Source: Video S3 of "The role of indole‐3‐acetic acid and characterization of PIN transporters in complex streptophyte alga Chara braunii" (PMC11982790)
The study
The authors ask what the auxin indole-3-acetic acid (IAA) does in the alga Chara braunii, and study two of its PIN proteins, relatives of land plant auxin exporters.

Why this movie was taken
It is one of five movies of cytoplasmic streaming in branchlet internodal cells, each with a different treatment (DMSO solvent, 0.1 or 1 µM IAA, 0.1 or 1 µM benzoic acid). This one is 1 µM IAA. A thallus tip with a whorl of branchlets was cut from a 3-week-old culture, left 15 min in its medium to recover, then placed on a slide in a drop of Chara medium with the treatment. Filming started 1 min after treatment. One panel, transmitted light in colour; no fluorescent marker is mentioned. Streaming velocities were tracked by hand from 10 s of data. The frames shown have no clock or scale bar, and the frame interval is not stated.

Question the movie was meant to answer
How does the material inside branchlet internodal cells move, and how fast, shortly after 1 µM IAA is applied?

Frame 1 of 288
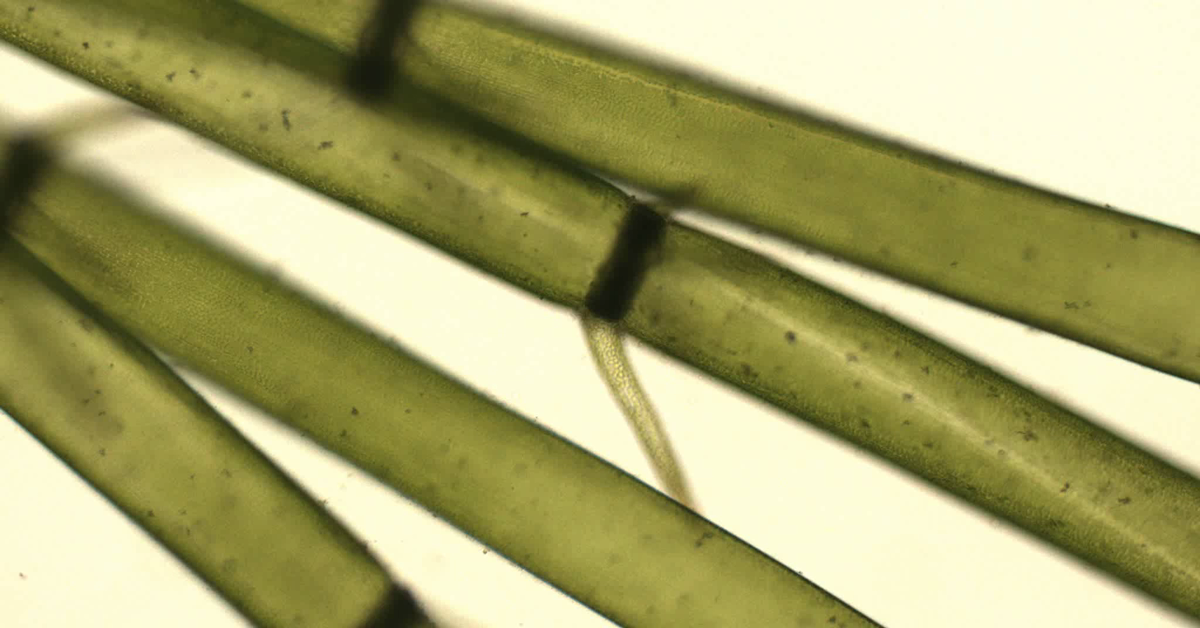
These branchlets are chains of single giant internodal cells, joined end to end at nodes of small, densely packed cells, which show as opaque bands. A slender, pale bract cell grows out from one node. *C. braunii* has no cortex of cells over its internodes, so light passes straight into each one.

In characean internodes generally, the chloroplasts sit still in files in the outer cytoplasm. Actin bundles run along their inner face, and myosin XI pulls endoplasmic membranes along them, dragging the rest of the endoplasm at tens of micrometres per second. The flow goes up one side and down the other around a large central vacuole, mixing a cell far too long for diffusion to serve. The pale stripe along the central internode is probably the neutral line, the chloroplast-poor strip between the opposed streams.

The experiment asks whether 1 µM IAA changes this transport within minutes; benzoic acid, another weak acid, helps separate an auxin effect from simple acid loading.

About a minute into treatment, the cells look intact, with fine-grained, even chloroplast layers and smooth, unbuckled walls that suggest maintained turgor. The dark specks may be inclusions carried by the flow or particles on the wall; a single frame cannot show streaming, and their movement will decide.

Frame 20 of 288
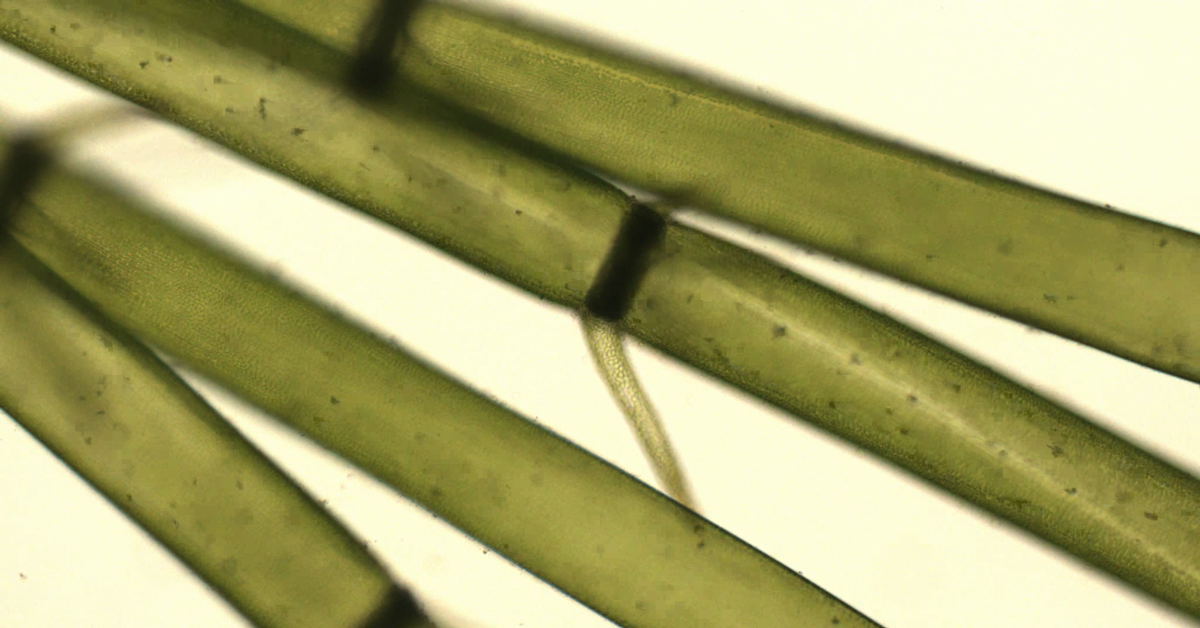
The internodal cells are streaming: myosin-driven endoplasm is circulating while the cells that hold it stay still. In the central branchlet, inclusions flanking the pale stripe travel in opposite directions below the node, one side toward it and the other away, at broadly similar, steady rates. Walls, nodes and the bract cell keep their places, so the branchlet is not drifting, and most specks are carried inside the cell rather than stuck to the wall.

Inclusions on or near the stripe barely move, which strengthens its identification as the neutral line. In characean cells, actin bundles of opposite polarity border this strip, so opposing drag cancels there. The slowest particles therefore need not mean that IAA has slowed transport.

Inclusions also advance in neighbouring branchlets, so the motor system is working across the whorl. Whether 1 µM IAA has altered its speed needs the solvent control and a time scale.

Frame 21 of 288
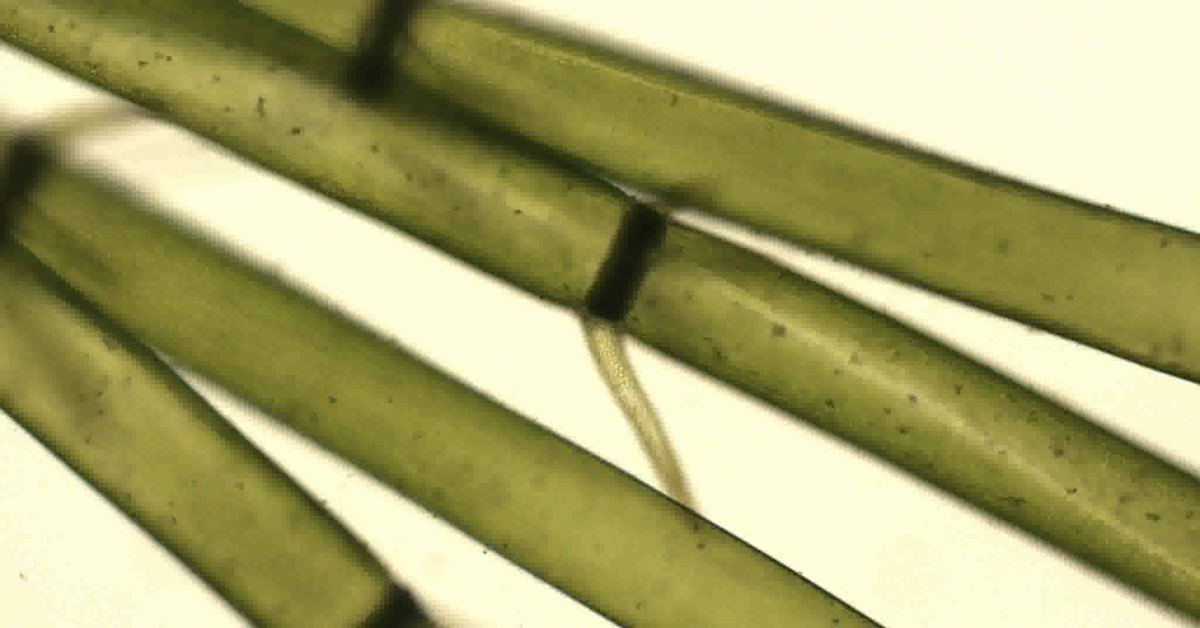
The system did not visibly change over this single frame step. Inclusions in the central branchlet and its neighbours sit almost where they were, as expected when endoplasm moves only a short way between consecutive frames. This step is too short to show whether streaming has sped up, slowed or paused, so it neither strengthens nor weakens the evidence for opposed streams.

The chloroplast layer seems to lose its fine grain in several branchlets at once, but this is video compression rather than a response to IAA. Characean chloroplasts are anchored in the cortical cytoplasm and would not rearrange together in separate cells within one frame. The walls, nodes, bract cell and neutral line all hold their places, and the cells show no sign of lost turgor.

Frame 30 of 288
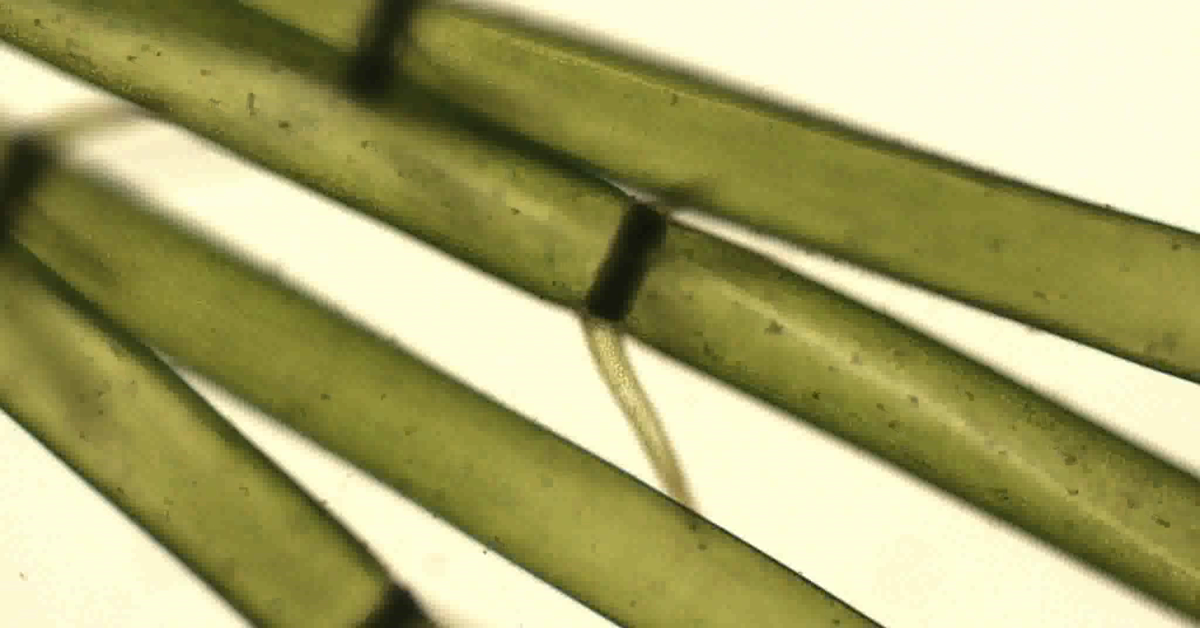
The endoplasm keeps circulating through the internode below the central node, with no visible stop or reversal. Inclusions on one flank of the pale stripe creep away from the node while those on the other creep toward it. At least two on the stripe hold their places, as expected along a neutral line.

Above that node, a pair of inclusions moves away from it, so that internode is streaming too. In characeans, each giant cell runs its own closed circuit and the nodal cells separate neighbouring streams, exchanging solutes through plasmodesmata.

In the branchlet alongside, a conspicuous pair of inclusions moves toward its own node, but less than half as far as the far-flank inclusions of the central internode travel. They probably ride at a different depth or nearer that cell's neutral line, so their lag does not show that its motors are weaker. Two inclusions in the branchlet on the bract-cell side also move toward their node, so streaming again shows across the whorl.

Sustained flow suggests that actomyosin remains active under 1 µM IAA, but does not show whether IAA changed its speed.

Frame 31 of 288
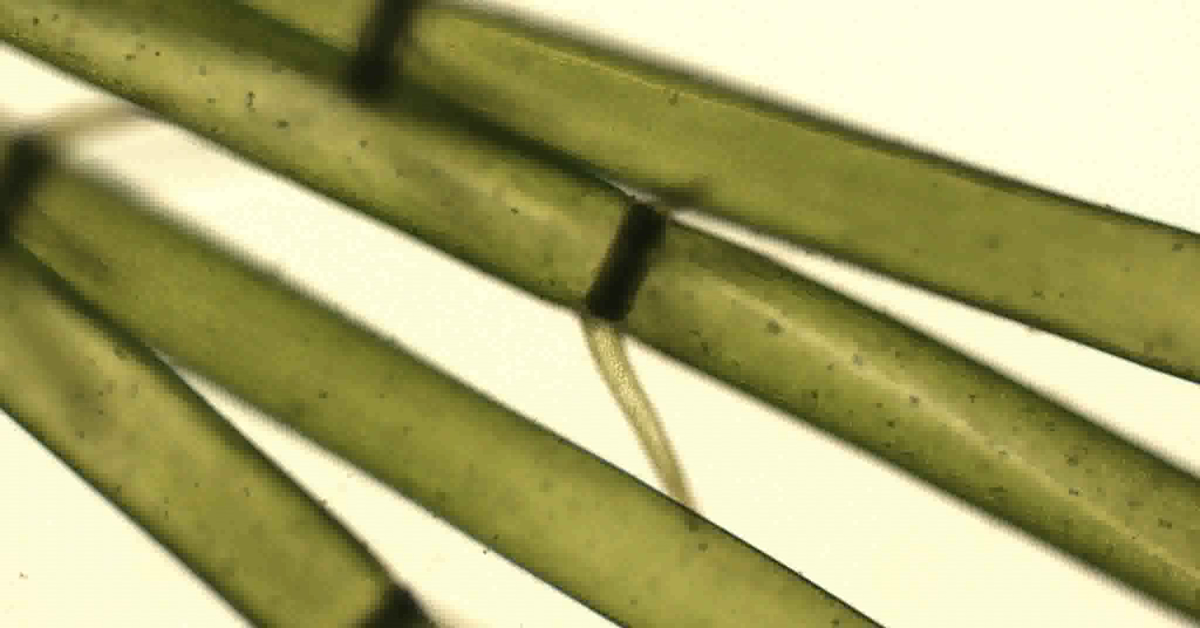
The streaming system did not visibly change over this single frame step. Below the central node, a few inclusions on the two flanks of the pale stripe seem to shift very slightly in opposite directions, toward the node on one side and away on the other. This matches the circulation already seen, but the shifts are close to the detection limit, so they cannot show whether myosin-driven flow sped up or slowed.

Three inclusions on or beside the stripe keep their places, as expected near a neutral line, although particles stuck to the outer wall would look the same over so short a step.

Many specks sharpen at once in the internode above the node, which is a refresh of the compressed video and not new vesicles or aggregates formed under IAA. The walls, node and bract cell hold their positions, with no sign of wilting or an abrupt response to treatment.

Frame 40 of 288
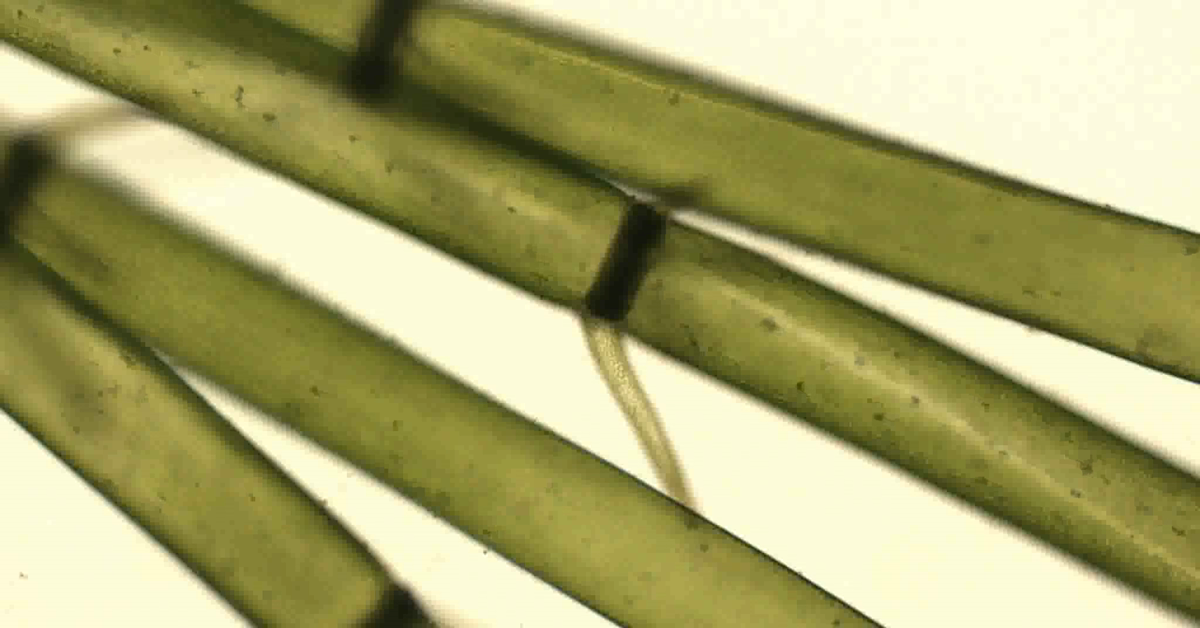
Streaming continues under 1 µM IAA, and the branchlet next to the central one now gives good evidence of its own circulation. An inclusion near that cell's outer edge advances away from its node, while several fainter ones across the cell creep toward the node. Opposite motion between stationary walls cannot be drift, so myosin is probably driving both arms of that cell's loop. This adds a return arm to the evidence for streaming beyond the central branchlet.

A larger, diffuse mass near that cell's other wall shifts only slightly toward the node while its outline changes. It may be a cluster of inclusions turning in the flow.

In the central branchlet, paired inclusions above the node move farther from it. Below the node, a few on one flank edge toward it, while several near the pale stripe stay put, so particle speed still depends on distance from the neutral line. No flow visibly stops or reverses, but a modest IAA effect on speed could still go unnoticed.

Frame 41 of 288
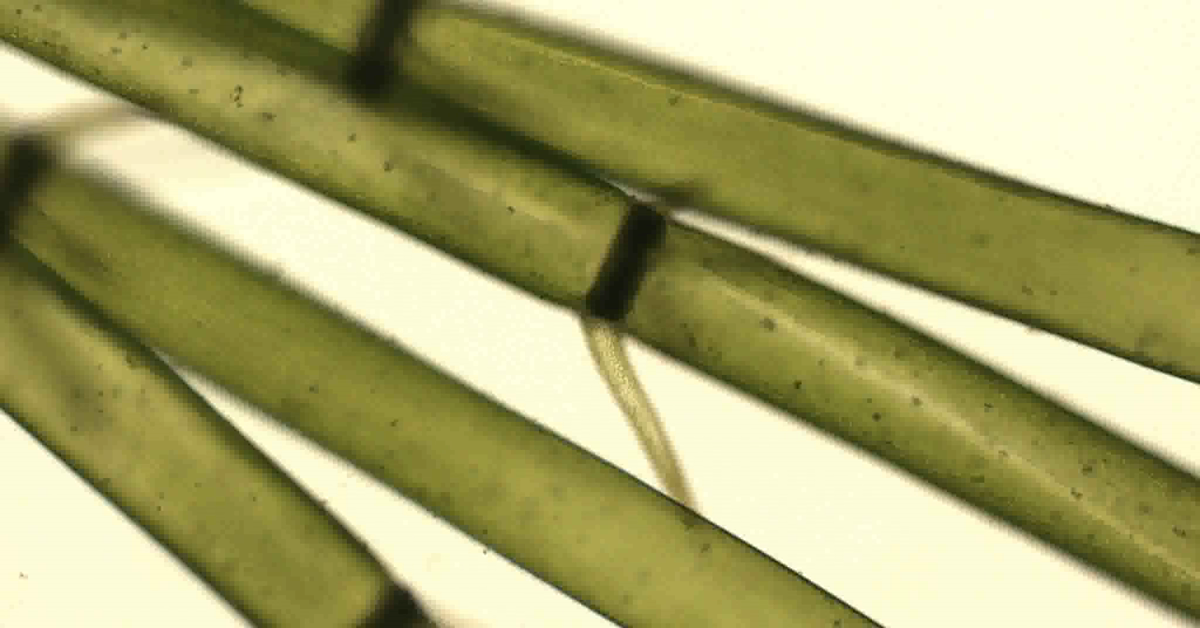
The streaming system did not visibly change over this single frame step. In the branchlet beside the central one, the inclusion near the outer edge shifts very slightly away from the node, and a pair across the cell edges very slightly toward it. These directions fit the myosin-driven loop already inferred, but the shifts are too close to the detection limit to measure speed or an IAA effect.

Two specks attached to the outside of that cell's walls keep their places, so they make useful fixed references: the branchlet is not sliding as a whole.

The diffuse mass near the wall stays put and its edges redraw as the compressed video refreshes, so the outline change I took for inclusions turning in the flow may have been an imaging effect. The inclusions that sharpen elsewhere are not newly formed. Walls, nodes and bract cell show no sign of lost turgor.

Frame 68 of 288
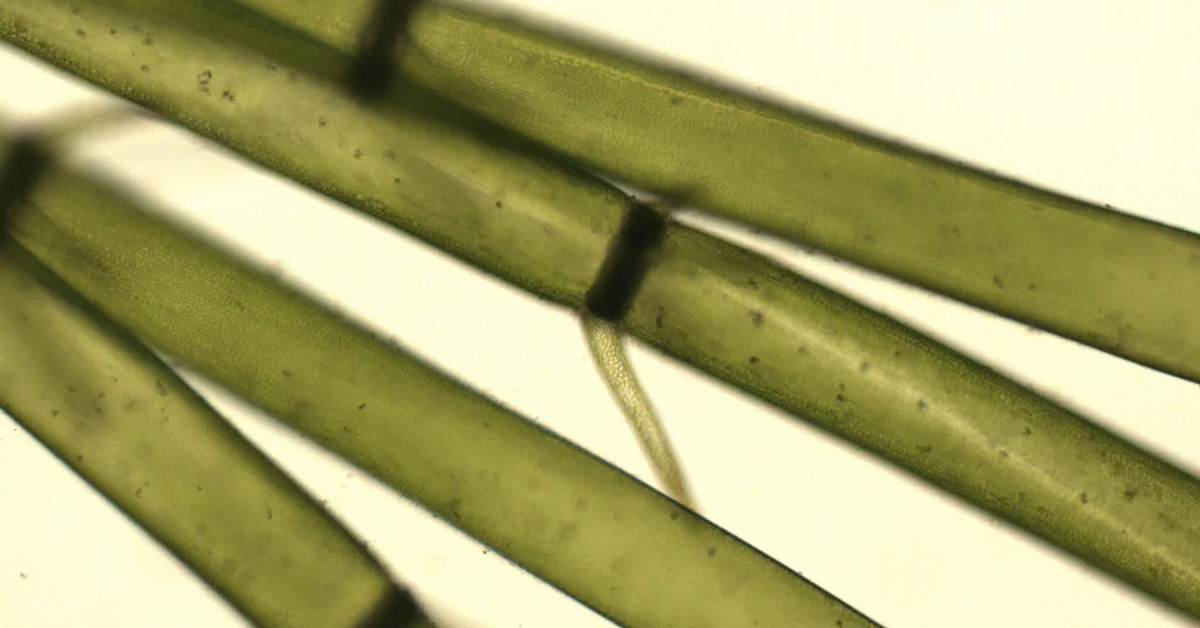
Streaming is steady through this interval, and the branchlet flanking the central one now shows a full loop. A pair of inclusions and the diffuse mass travel together toward its node along one wall, while a fainter inclusion advances away along the opposite edge and specks outside the walls stay put. The mass is therefore probably a cluster of inclusions carried in the endoplasm, so I was too quick at frame 41 to doubt its movement.

In the central branchlet, inclusions on the two flanks of the neutral line cover similar distances in opposite directions, as expected if myosin drives both arms about equally. Two inclusions on the line creep only a fraction as far away from the node, so they are probably inside the cell, in the slow shear zone between the streams, rather than stuck to the wall.

Inclusions in the branchlet on the bract-cell side move toward its node too, strengthening the case for whorl-wide streaming. Flow under 1 µM IAA shows no stalling or surge, but its speed relative to solvent remains unknown.

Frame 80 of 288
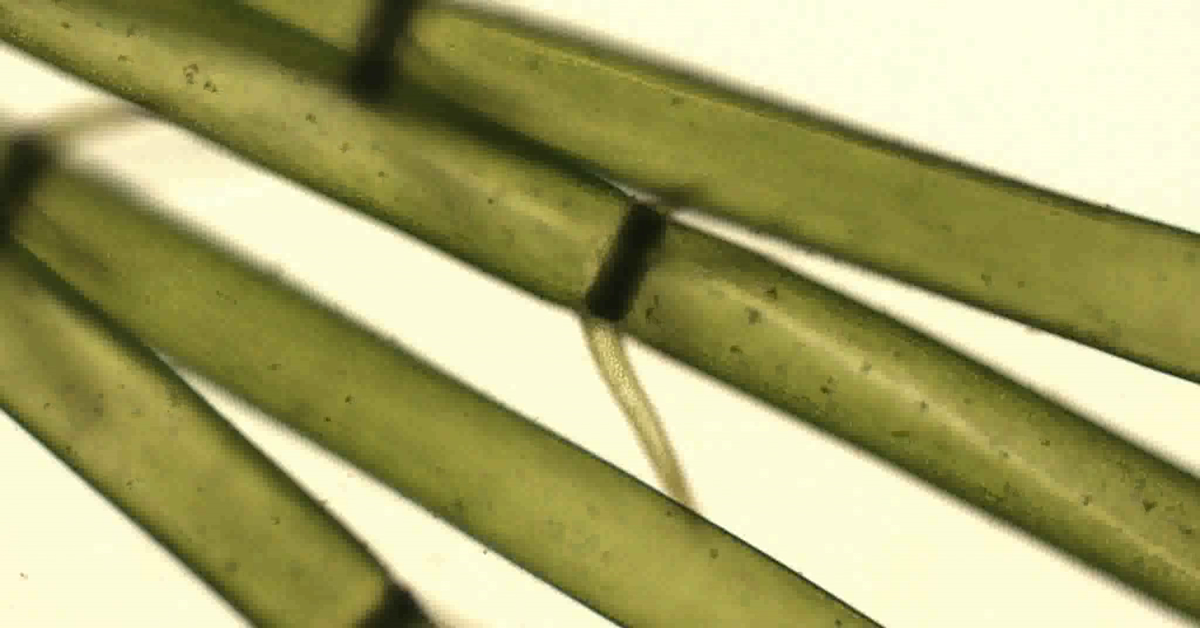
The central internode below the node keeps its two streams in balance: an inclusion on the far flank of the neutral line is carried steadily away from the node, while several on the bract-cell flank travel about the same distance toward it. Matched travel is what a closed loop requires, since endoplasm delivered to the end wall must return along the other arm, and both arms probably run on the same myosin XI along oppositely oriented actin bundles.

An inclusion close to the node advances less than those farther down the same flank and drifts slightly toward the cell's midline. It may be entering the end turn, where characean streams cross to the other side, but the shift is small.

Inclusions on the line stay nearly fixed. Above the node, the clustered inclusions move farther away, and two in the bract-cell-side branchlet continue toward their own node. The flow shows no pause or reversal under IAA. The chloroplast layers lose their fine grain in all cells together through compression, not chloroplast movement.

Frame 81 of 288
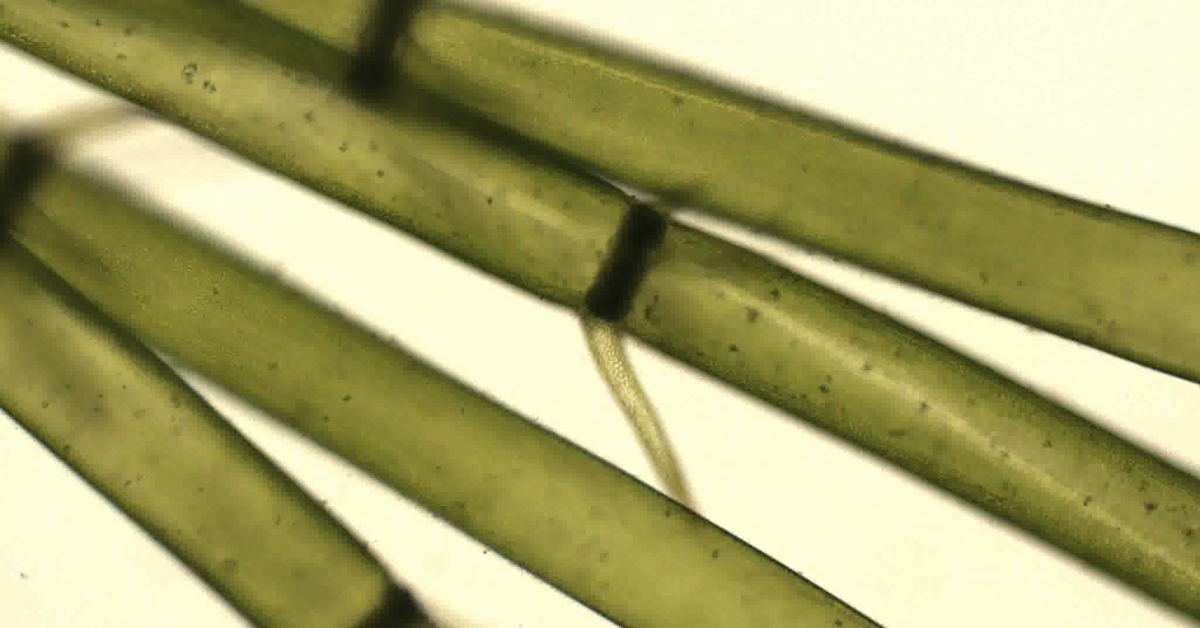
Endoplasm carries on along the same paths, with only a very small advance in this single step. In the branchlet beside the central one, a pair of inclusions and a fainter cluster edge toward the node, while an inclusion near the outer edge edges away from it. Two specks attached to the outside of the walls stay fixed. The directions match that cell's myosin-driven loop, but the shifts are too near the detection limit to measure speed or show an IAA effect.

The fine grain returns to the chloroplast layers and the bract cell together as the compressed video refreshes. Its abrupt return in separate cells supports the earlier view that the chloroplasts had not moved, as expected for plastids anchored in the cortical cytoplasm. The inclusions that sharpen with it are not newly formed. Walls and nodes hold their places, with no sign of turgor loss.

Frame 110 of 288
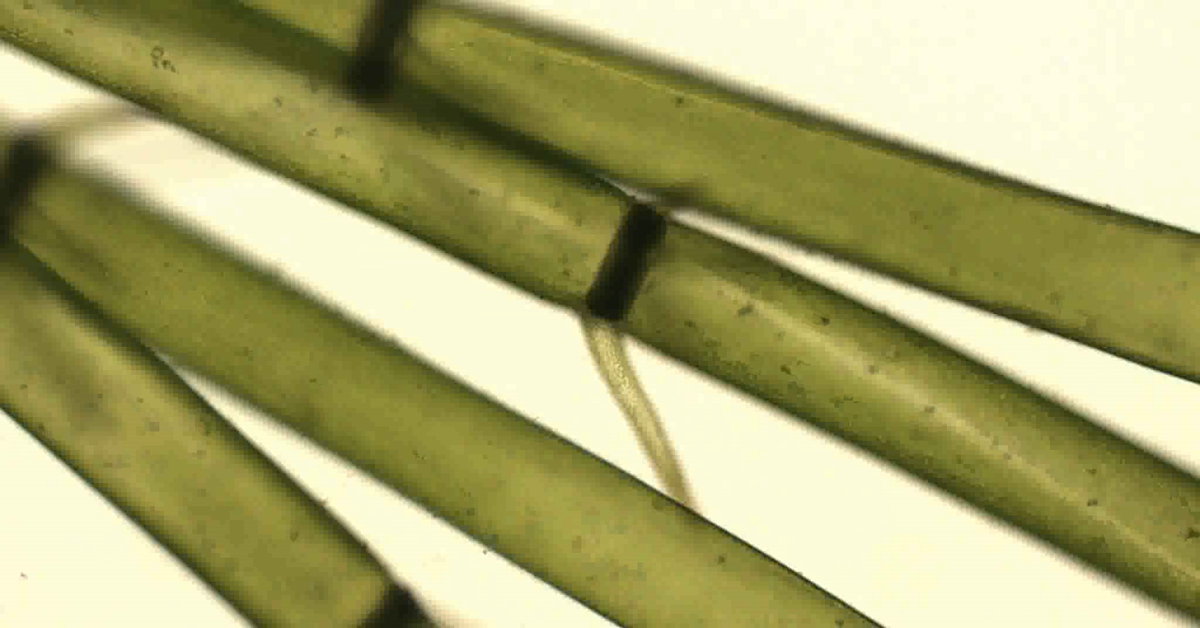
Myosin-driven streaming continues at a nearly constant pace through the interval. On the central internode's far flank, below the node, an inclusion and a cluster farther down are carried steadily away from the node, while inclusions on the bract-cell flank travel nearly as far toward it. Close to the node, a pair of inclusions that has come down the bract-cell flank stops approaching and swings sideways along the end wall, toward the far flank. The cell is probably turning its stream there, since characean actin bundles curve around the cell end.

Two inclusions on the neutral line creep in the far flank's direction, covering only roughly an eighth of its distance, while the one at the head of the line creeps about as far the other way, toward the node. They are probably dragged by whichever stream they lie nearer, in a strip without actin tracks of its own.

Above the node, clustered inclusions continue away from it. In the adjacent branchlet, a pair and the diffuse mass continue toward theirs.

In characeans, an action potential raises cytosolic calcium and freezes streaming (PMC4958633). No such arrest appears here, so calcium probably remains low enough for myosin to work under 1 µM IAA. That does not exclude a modest change in speed. Fainter inclusions fade late through compression, not breakdown.

